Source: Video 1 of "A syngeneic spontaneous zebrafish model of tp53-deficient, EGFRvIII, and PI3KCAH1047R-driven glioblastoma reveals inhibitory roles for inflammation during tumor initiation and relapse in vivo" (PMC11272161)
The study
The authors make brain tumors in zebrafish by injecting one-cell tp53-/- mutant embryos with DNA that drives human EGFRvIII, human PI3KCA H1047R and the red protein mScarlet from the her4.1 promoter (neural progenitors and radial glia). They call this combination p53EPS. They then study the tumors and the immune cells around them in living fish.

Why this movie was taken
It is part of the live confocal imaging of microglia/macrophages at early tumor stages. It shows the brain of a p53EPS-injected zebrafish at 12 days post fertilization, carrying the transgene Tg(mpeg1.1:EGFP). EGFP marks microglia/macrophages (green). her4.1:mScarlet marks the oncogene-expressing cells; these are taken to be the magenta cells, although the caption does not give the colors. Single panel, no labels. Frame interval, total duration, scale and whether frames are single planes or projections are not stated for this movie. The file has 181 frames, of which only about 64 are distinct, so many frames are repeats.

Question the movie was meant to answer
Where are the microglia/macrophages relative to the mScarlet-expressing cells, what shapes do they have, and how do they behave over time?

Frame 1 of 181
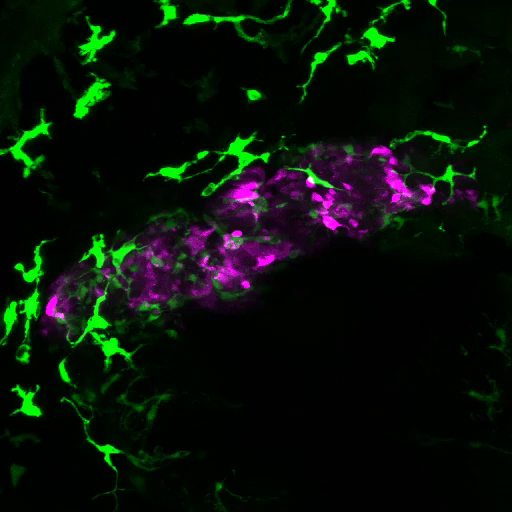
Microglia and other macrophages, reported by mpeg1.1:EGFP, surround and contact a young oncogene-driven lesion in this 12-day-old brain. The her4.1 promoter drives EGFRvIII, PI3KCA H1047R and mScarlet in radial glia and progenitors lacking p53, so growth signalling meets a weakened cell-cycle and apoptosis checkpoint. The mScarlet-positive cells, as I take them to be, form a continuous elongated mass with uneven expression.

Microglia normally survey brain tissue by extending and retracting processes, and in zebrafish they clear dying neurons. The movie asks whether they ignore, patrol, support or engulf these abnormal cells.

At this moment they are in mixed states. Some cells are branched, including one at the far end of the mass with several thin arms, which suggests surveillance; others away from it are compact with ruffled edges, perhaps mobile or activated. Several cells lie along the margin, and at one end their processes reach over or into the mass. Fainter, rounder EGFP profiles sit among the mScarlet cells and could be infiltrating macrophages, or cells lying deeper. Hollow EGFP cell bodies near that end may hold phagocytic vacuoles. One bright mScarlet body overlaps an elongated microglial cell, but a still frame cannot separate contact from engulfment or stacking in depth.

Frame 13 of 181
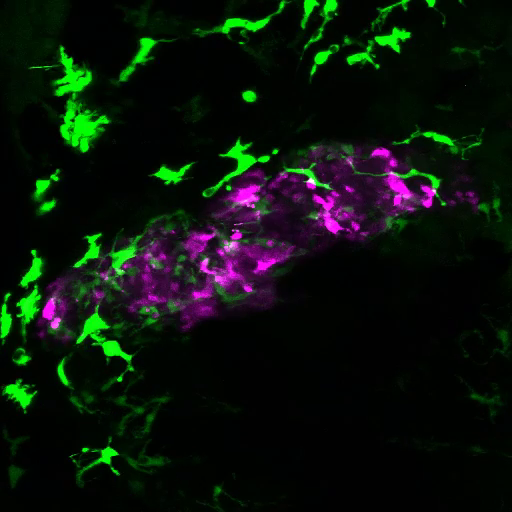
The microglia are reshaping far faster than the lesion is: most of the mScarlet-positive mass holds its form, while EGFP cells around it extend, retract and move. This probably reflects actin-driven surveillance, with contacts to tumor cells made and dropped individually.

The branched cell I called surveillant at the far end has shifted onto the mass. It gave up its star shape late in the interval and now stretches over bright mScarlet cells, one arm hooking around them. That suggests local probing, but none of those cells is visibly taken up. Other cells withdraw: one near the margin lost its long arms toward a neighbour, and at the opposite end a cell pulled back the process it had laid across the mass.

Beside the bright mScarlet cell at the near-end tip, a small mScarlet piece rounds up against a faint EGFP profile, perhaps a fragment or small cell being handled there. The elongated microglial cell still overlaps its bright mScarlet body, favouring lasting association over a passing touch, though stacking in depth remains possible. The compact cells away from the lesion moved and spread most; their comb-like edges may partly be motion during scanning, so my "ruffled" reading was too firm.

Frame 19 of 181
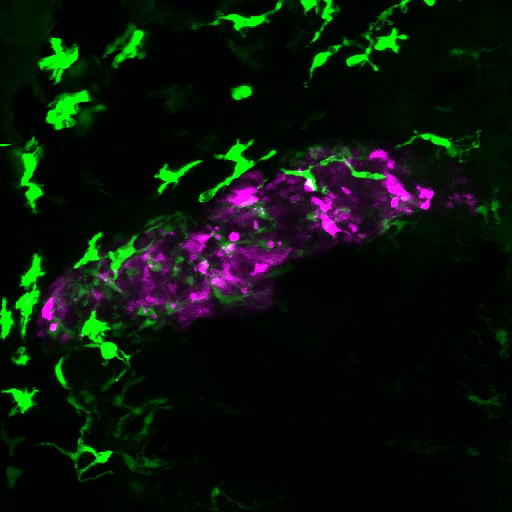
The microglia keep trading one contact for another, and the clearest probe has ended without a visible kill. The cell that hooked an arm over bright mScarlet cells at the far end has withdrawn it, drawn its body inward over the mass and sent a long, beaded process toward its elongated neighbour, leaving those tumor cells in place. This supports local sampling over engulfment.

The elongated neighbour pulls in its outer arm yet covers more of its bright mScarlet body, so a stable contact or slow uptake is likelier, though depth stacking remains possible. At the near-end tip, the rounded mScarlet piece now stands apart from the bright cell, bedded on the faint EGFP profile, as a shed fragment might be. In mid-lesion a bright mScarlet body, present from the start, now looks round and smooth; it could be dying or dividing.

Outside the mass, a margin cell's detached-looking beads are now one continuous process, while a nearby cell extends a long arm. The branched cell well away from the lesion also rebuilds its arms, so this remodelling does not require tumor contact. The compact cells shift again but do not converge on the mass.

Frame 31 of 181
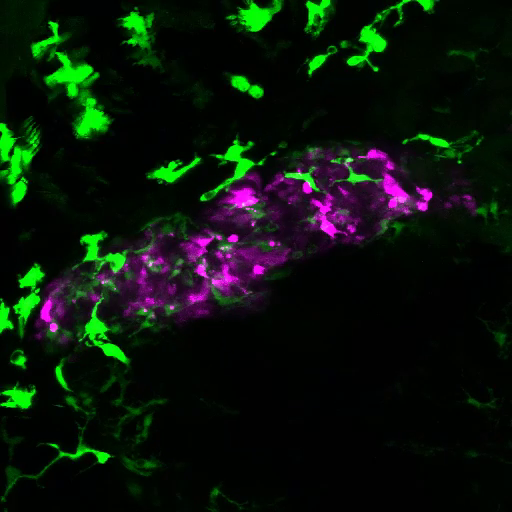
The microglia keep contacting the lesion without visibly clearing it, and the best candidate for uptake has weakened. The elongated cell still touches its bright mScarlet body, but their signals now separate, with the body just beneath the cell. This fits contact or stacking in depth better than the slow uptake I kept open.

Its far-end neighbour first kept a thin, beaded process toward it, then pulled that back and became compact with short arms. Outside the margin, another cell likewise reached toward its neighbour and withdrew. At the near end, one cell pushes a new process onto the mass while the rounded cell beside it becomes spindle-shaped and loses its thin arms, probably shifting from probing toward moving.

The smooth mid-lesion body persists undivided and uncleared. Away from the lesion, a round EGFP cell now appears as two touching bodies: possibly division, or a second cell arriving. The branched cell there extends one long arm as its lower loop disappears.

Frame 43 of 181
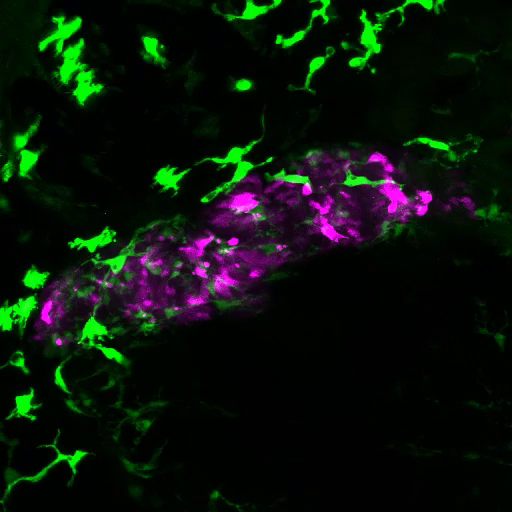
The microglia now move apart and some commit more of themselves to the lesion. At its upper near-end margin, two touching cells separate: one flattens outside, while its partner changes from a rounded body into a branched cell with long processes over the mScarlet mass. A dark hollow in its body could be a vacuole, but no mScarlet cargo is visible there. At the far end, the compact cell sends an arm back over bright mScarlet cells, so probing is repeated, again without loss of those cells.

Contacts outside the lesion remain brief: one margin cell links to its neighbour by a long arm, then retracts into a spiky, compact form. The elongated cell stretches away but keeps its end on the same mScarlet body. A rounded near-end mScarlet body shrinks and shifts, possibly a dying fragment or one leaving focus.

The paired round EGFP bodies are one again, which argues against my suggestion of division.

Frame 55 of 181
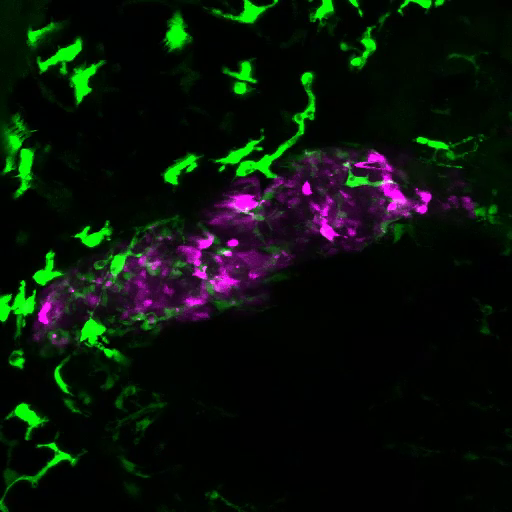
The microglia give up their longest contact without a kill, while the near end now offers a better candidate for engulfment. The elongated cell withdraws toward its neighbours at the margin, first leaving a thin process on its mScarlet body, then none. The body remains intact, so the contact was reversible and slow uptake is unlikely.

Outside the mass, another cell opens its process into a loop, then forms a beaded strand running to those margin cells; they may be touching or only overlapping in depth.

At the near end, the small mScarlet body that lay against faint EGFP loses about two-thirds of its visible area and is now a dot at the inner edge of a faint EGFP ring. That probably represents a fragment in a phagosome, although loss of focus and a process passing around it could look similar. The branched cell nearby rounds up and ends one process in a hollow bulb, resembling the phagocytic branch tips known in zebrafish microglia [PMC9674339], but no mScarlet is evident inside. The far-end cell still holds its bright mScarlet neighbours, which persist.

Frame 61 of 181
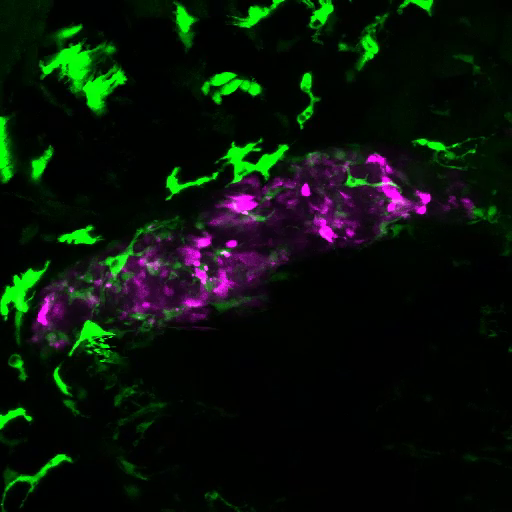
The microglia again break off contacts quickly, and one near-end cell may be bringing a phagosome inward. The branched cell there no longer shows its hollow branch tip; instead a dark hollow sits in its cell body. Zebrafish microglia are known to engulf dying neurons at branch tips and carry the phagosomes to the soma, so the bulb was probably pulled in, though the tip may simply have collapsed beside an older vacuole. Still no mScarlet cargo is visible. The neighbouring mScarlet dot can no longer be picked out within its faint EGFP ring; digestion, movement out of focus or a passing process would all fit, so engulfment stays unproven.

The beaded strand outside the mass has parted, leaving a short piece with hollow swellings while the margin cells shorten and branch; a nearby cell now reaches toward them. At the far end, a microglial arm remains on bright mScarlet cells, most of which persist, although a slender mScarlet extension beside it has gone, perhaps retracted or out of focus.

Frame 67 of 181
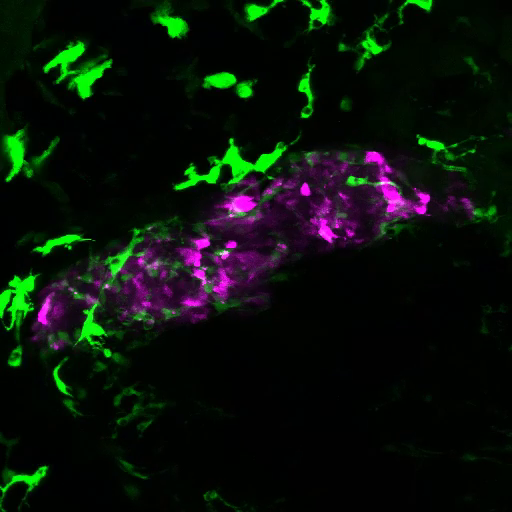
The microglia outside the lesion now gather along its margin: the cell that was reaching toward its neighbours has shortened its arm and shifted its body up to them, so three EGFP-positive cells form an almost continuous chain beside the mass. The arm probably attached and the cell body followed it, although overlap in depth could look the same. The chain's far cell also sends a thin process back toward the hollow, beaded cell.

At the near end, the branched cell keeps the dark hollow in its body, so a vacuole persists without visible mScarlet cargo. It narrows and sends a thin process toward its lower neighbour, which raises an arm to meet it. The far-end cell drops its upper branch but keeps its arm on bright, intact mScarlet cells, again favouring contact over clearance.

Away from the lesion, the comb-like edges have gone, strengthening the motion explanation. The paired round bodies are separate again, so their earlier fusion into one was probably overlap, leaving division unresolved.

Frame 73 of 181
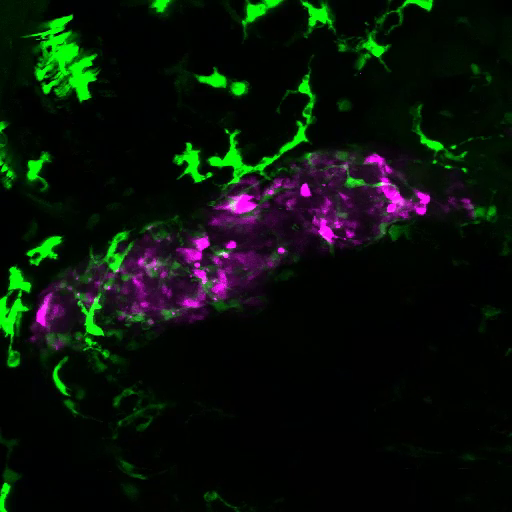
The microglia swap partners along the lesion margin: the three-cell chain breaks at one end as it joins at the other. Its near-end cell detaches into a compact, spiky form, while its far-end cell stretches away from the mass and meets the hollow, beaded cell in a continuous EGFP strand. That cell's swellings largely even out, as if it were extending again, though overlap in depth could mimic a join.

Inside the near end, the branched cell withdraws its upper arm and now shows at least two dark hollows. These probably are vacuoles, still without visible mScarlet cargo, or gaps between folded processes. Its lower neighbour narrows, with EGFP beads beneath it where arms had been.

EGFP signal spreads over the edge of the large bright mScarlet body just beneath the margin cells, whereas the body that the elongated cell released stays free of it, so contact has moved rather than resumed. Between those two bodies, a slender EGFP profile lies alongside a small mScarlet dot. Another small, round mScarlet body appears mid-lesion, where a faint EGFP profile lay; it may be an apoptotic fragment or a cell entering focus. The far-end cell regrows its upper branch while still touching intact mScarlet cells.

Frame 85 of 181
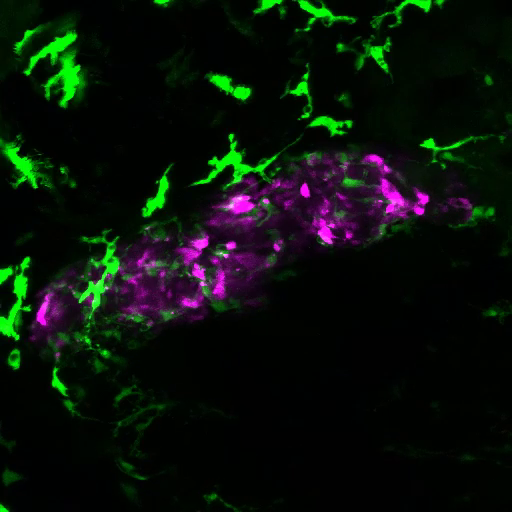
The microglia keep exchanging contacts, and one margin cell now travels. The spiky cell that left the chain becomes spindle-shaped and moves along the lesion toward its near end, a thin process trailing behind, as expected of actin-driven migration. The strand outside the mass breaks: its middle portion condenses into a compact cell, while the margin cell keeps only a fine process pointing at it.

Inside the near end, the branched cell rebuilds its upper arms around a still-hollow body, and its lower neighbour shifts up to meet it, leaving thin, beaded processes behind. At the far end, the microglial cell thins its arms to faint threads and dims, as if retracting or sinking below the focus; the bright mScarlet cells it had lain across remain, so another probe ends without clearance.

Near the long-lived bright body, a small mScarlet dot now lies within the outline of the rounded end of a curved EGFP process. This could be early uptake of a fragment, but could equally be overlap in depth. The mid-lesion round body persists too, now elongated and bordered by faint EGFP.

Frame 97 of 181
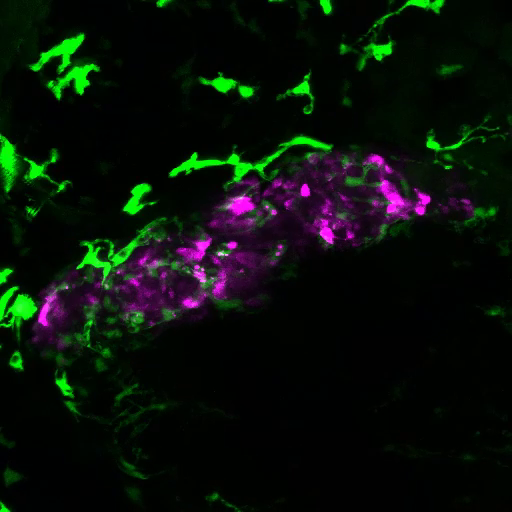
The microglia pull out of the lesion's near end and redeploy along its edge. The branched cell and its lower neighbour first bunch at the upper margin, trailing beaded processes, then separate: one folds into loops, while the other, still hollow, stretches along the border toward mid-lesion. This fits actin-driven crawling, perhaps guided by the tissue boundary, and shows that deep contact is reversible. Nearby, another EGFP-positive cell rounds up against the bright mScarlet cell at the near-end tip, which stays intact.

The compact cell from the broken strand moves down onto the margin and rejoins its former partner, then together they smooth into one long EGFP band; two touching cells are likelier than fusion. The far-end stub regrows a process, so probing resumes.

The mid-lesion mScarlet body is now two smaller dots edged by EGFP, strengthening the case for a dying cell being taken up, though a change of focus could do this. Away from the lesion, the comb-edged cell becomes a branched star, so it was not committed to an amoeboid state.

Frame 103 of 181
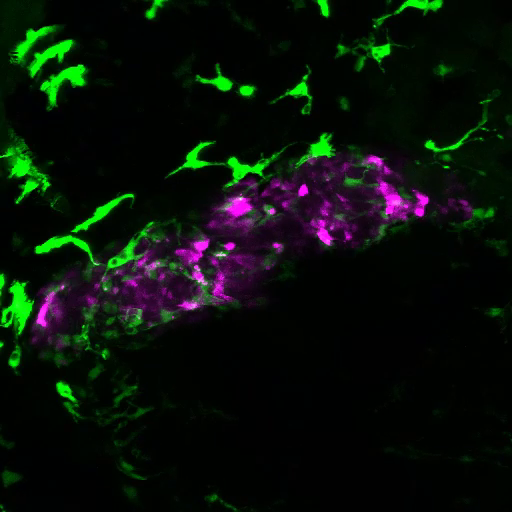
The microglia at the near end carry their withdrawal further. The looped cell unfolds into a crescent outside the lesion, leaving only a thin tail that reaches toward its hollow neighbour, probably a trailing process still attached as the body crawls off. The compact margin cell stretches into a spindle and draws close to it, so leaving the mass brings a new partner. The hollow cell stays on the border, its vacuole-like space still without visible mScarlet cargo.

The long EGFP band separates: its far portion contracts into a spiky cell against the lesion, while its partner keeps a fine process toward it. This supports touching cells over fusion.

At the near-end tip, the rounded cell becomes irregular and elongated, and its bright mScarlet neighbour remains intact. The two mid-lesion dots now touch, one brighter than the other, still within a faint EGFP rim, so uptake of fragments stays possible there without gaining weight. Near the long-lived bright body, the EGFP profile has drawn into a compact cup holding its mScarlet dot, which favours uptake more strongly but is still short of proven engulfment.

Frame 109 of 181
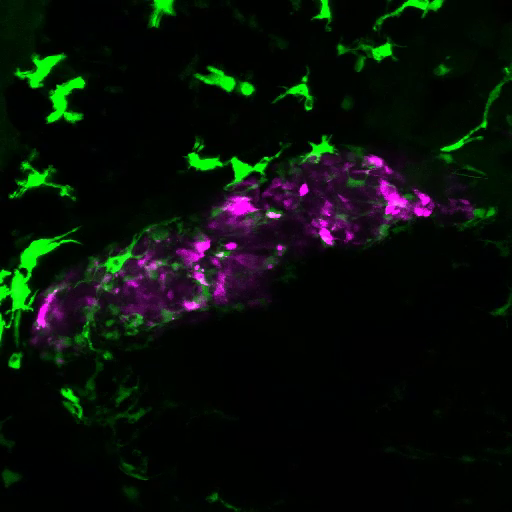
The microglia that left the lesion's near end complete their detachment and probably crawl round to its tip. The crescent and the spindle-shaped cell are gone from the upper border, while a large EGFP-positive body with two thin tails pointing back that way now joins the cell at the tip. Two tails suggest both cells arrived, though one branched cell could look the same. The crescent's link to its hollow neighbour was therefore temporary; that neighbour stays on the border with a smaller hollow and a long, fine process. The bright mScarlet cell at the tip remains intact beside the gathering.

Further along, a margin cell pulls in its long arms and becomes compact with short projections, while a cell beyond the far end extends away from the lesion.

The small dot near the long-lived bright body now appears elongated, with mScarlet and EGFP overlapping directly. That strengthens the case for fragment uptake, although overlap in depth is still possible.

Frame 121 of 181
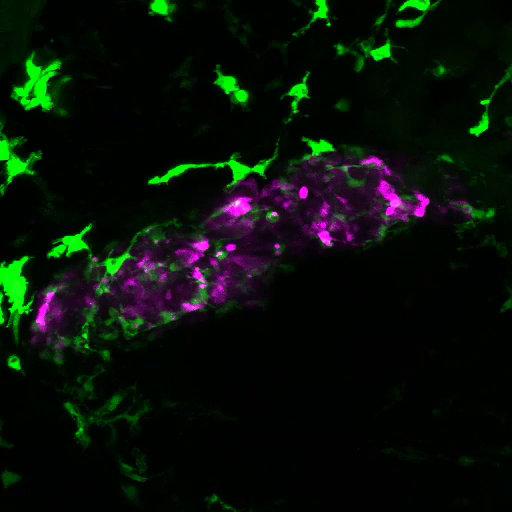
The gathering at the near-end tip loosens, as the large EGFP body with two tails resolves into two cells joined by a thin bridge, which then parts. That confirms at least two cells had arrived. The outer one becomes compact and branched beside the lesion, close to the hollow cell, so crawling round the tip was not a one-way departure. The bright mScarlet cell there remains intact.

Along the margin, the compact cell stretches into a long spindle pointing toward the near end, still tethered to its partner, probably through actin-driven protrusion. That partner sends a fine process outward toward a branched cell away from the lesion, which reaches back. Beyond the far end, another cell pulls in its long arm and thickens.

Near the long-lived bright body, the small mScarlet dot now sits within a rounded EGFP profile. This is the best candidate yet for a fragment inside a phagosome, though it has not visibly been digested and depth overlap is not excluded. The larger bright tumor cells persist, so any uptake appears limited to small pieces.

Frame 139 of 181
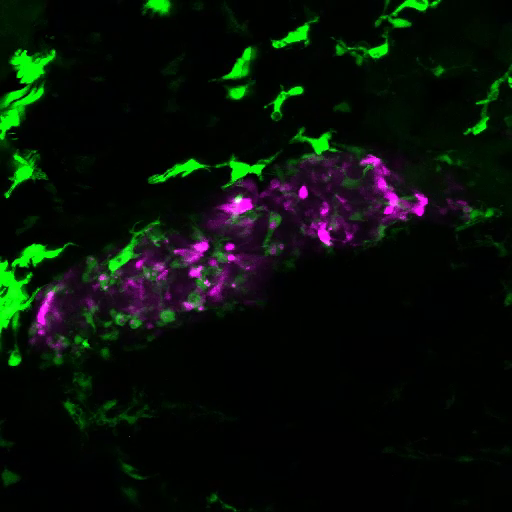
The microglia keep sampling one another and the lesion, and the fragment-uptake candidate gains support. Near the long-lived bright body, the small mScarlet dot sits in the middle of a round EGFP cell, then dims by about 40% as that cell stretches toward a second dot edged by EGFP. One macrophage carrying and collecting debris would fit, with digestion or quenching of its cargo, but overlap in depth or a change of dot is not excluded. The larger bright tumor cells persist.

At the near end, the compact cell and its hollow neighbour join by an arm, then part; the compact cell moves back toward the tip cluster. The margin spindle branches, shortens and re-extends, never losing its tether for long.

Other faint, round EGFP profiles in the near half now carry small mScarlet bodies on or inside them: one just beneath the hollow cell, another beside the smooth mid-lesion body. The lesion as a whole is no blurrier, so a general loss of focus does not explain this. Away from the lesion, a branched cell forms a hollow tip without mScarlet, so such phagosome-like bulbs need no tumor contact. One of the paired bodies elongates and separates, confirming two cells.

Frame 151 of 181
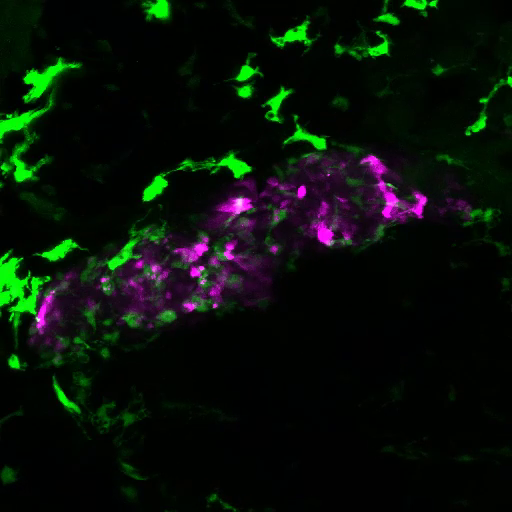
The microglia release another set of contacts, but the debris-carrying reading holds. Near the long-lived bright body, the EGFP cell keeps its mScarlet dot, and its arm thins to a stalk ending in a small hollow curl beside the second dot, which has a dim EGFP rim of its own. This could be one macrophage with two cargoes or two meeting cells, and depth overlap is not excluded. In mid-lesion, another EGFP profile curves beside the smooth bright body and overlaps a smaller mScarlet body next to it.

The hollow cell on the border first curves a process into a ring around a weakly labelled patch of the lesion, then loses the ring and grows tangled processes. This could be an abortive phagocytic cup, as is common for zebrafish microglia facing dying neurons [PMC9674339], but encircling without uptake fits as well.

Along the margin, the spindle's body crawls toward the near end, drawing its tether out into long strands, then becomes compact. Its partner briefly reaches the next margin cell, then withdraws. The compact cell at the tip also detaches.

Away from the lesion, the hollow-tipped cell shortens and thickens beside its bulb, perhaps bringing phagosome and soma together. Below the near end, a slender EGFP cell appears where a similar one lay earlier. The larger bright tumor cells remain.

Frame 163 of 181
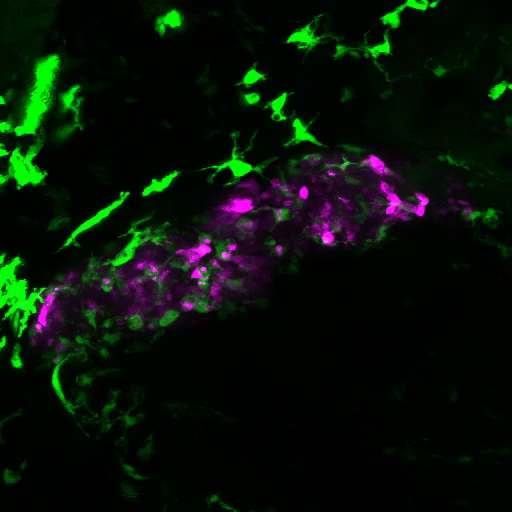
The microglia make a burst of contacts along the lesion margin, then drop nearly all of them. The hollow border cell reaches out of the mass with two long processes to meet the traveling spindle, then withdraws them. The spindle loses its tether too, and its former partner pulls in those strands and becomes a star with fine radiating arms, probably returning to surveillance. The compact cell freed from the tip extends into a long spindle pointing at the traveler without clearly touching it.

Farther along, the hollow-tipped cell joins its margin neighbour, whose process briefly dips into the mass, then they part. The bulb is again distinct from the soma, which weakens my idea that the two were coming together. Below the near end, the slender cell lengthens to the lesion's edge.

EGFP no longer overlaps the bright mScarlet body beneath the star-shaped cell, yet that body persists: contact without clearance. At the lower border, another bright tumor cell shrinks to a round ball while an EGFP arc cradles its underside, which could be an early cup or only contact with a rounding cell. Deeper in the lesion, the EGFP cells carrying small mScarlet bodies keep them, including one whose mScarlet now looks split into two pieces.

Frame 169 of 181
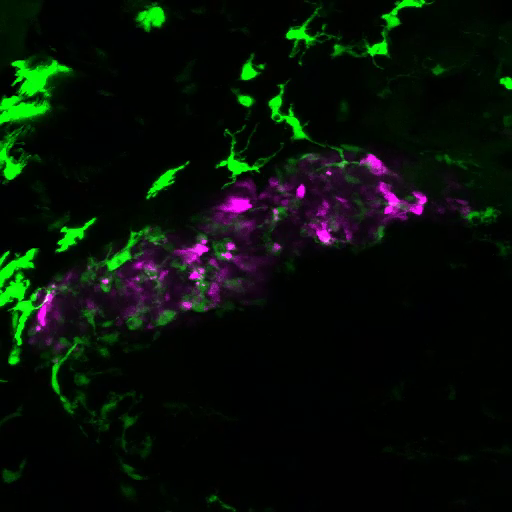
The microglia re-form contacts at both ends of the lesion while its middle margin loses them. Toward the far end, the hollow-tipped cell rejoins its margin neighbour, which sends a long, thin process into the mass. It meets a fine EGFP-positive process already lying there, so that piece may have been its own arm partly out of focus, or a second cell's.

At the near-end tip, a process loops over one end of the bright mScarlet cell, with direct signal overlap. This could be an early phagocytic cup, but similar rings have dissolved before and the cell remains intact. At the lower border, the tumor cell that had rounded up regains its angular shape with EGFP still beneath it, so cradling has not led to uptake. Inside the lesion, a rounded EGFP profile now reaches around the smooth mid-lesion body as well as holding the smaller one beside it.

Along the middle margin, the spindle that pointed at the traveler contracts toward the near end, so that reach ended without visible contact. The hollow border cell withdraws most of its tangled processes. The star-shaped cell drops its near-end arm while keeping long outward ones, consistent with surveillance rather than clearance.

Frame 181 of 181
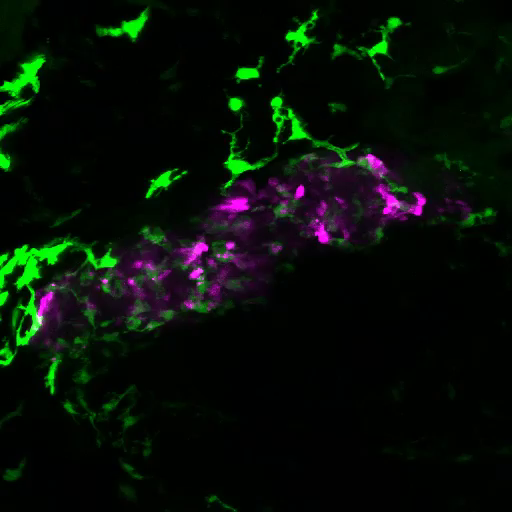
The microglia end the movie still exchanging contacts around a lesion whose brightest cells remain. At the near end, the spindle that had contracted is drawn into the tip cluster. The hollow border cell meets it with a branched process, then its body shifts toward it as its mid-lesion arm disappears, as if attachment preceded actomyosin-driven translocation. EGFP first spreads over both ends of the bright tip cell, the most it has covered, then pulls back to one end and leaves the cell intact, favouring repositioned contact over a closing phagocytic cup. The lower-border tumor cell is also released.

Toward the far end, the margin cell thickens its arm into the mass up to a bright mScarlet cell; its continuity with the earlier fine piece suggests that was its own arm. The star-shaped and hollow-tipped cells now nearly join through thin processes, so the star was not settling into isolated surveillance.

Inside the lesion, several faint EGFP cells still hold small mScarlet bodies, one of them broken into several specks, as expected of debris being processed. The movie thus shows two patterns: bright, branched cells making reversible contacts, and fainter, rounder cells that probably carry tumor fragments, with no clear engulfment of a whole bright tumor cell.

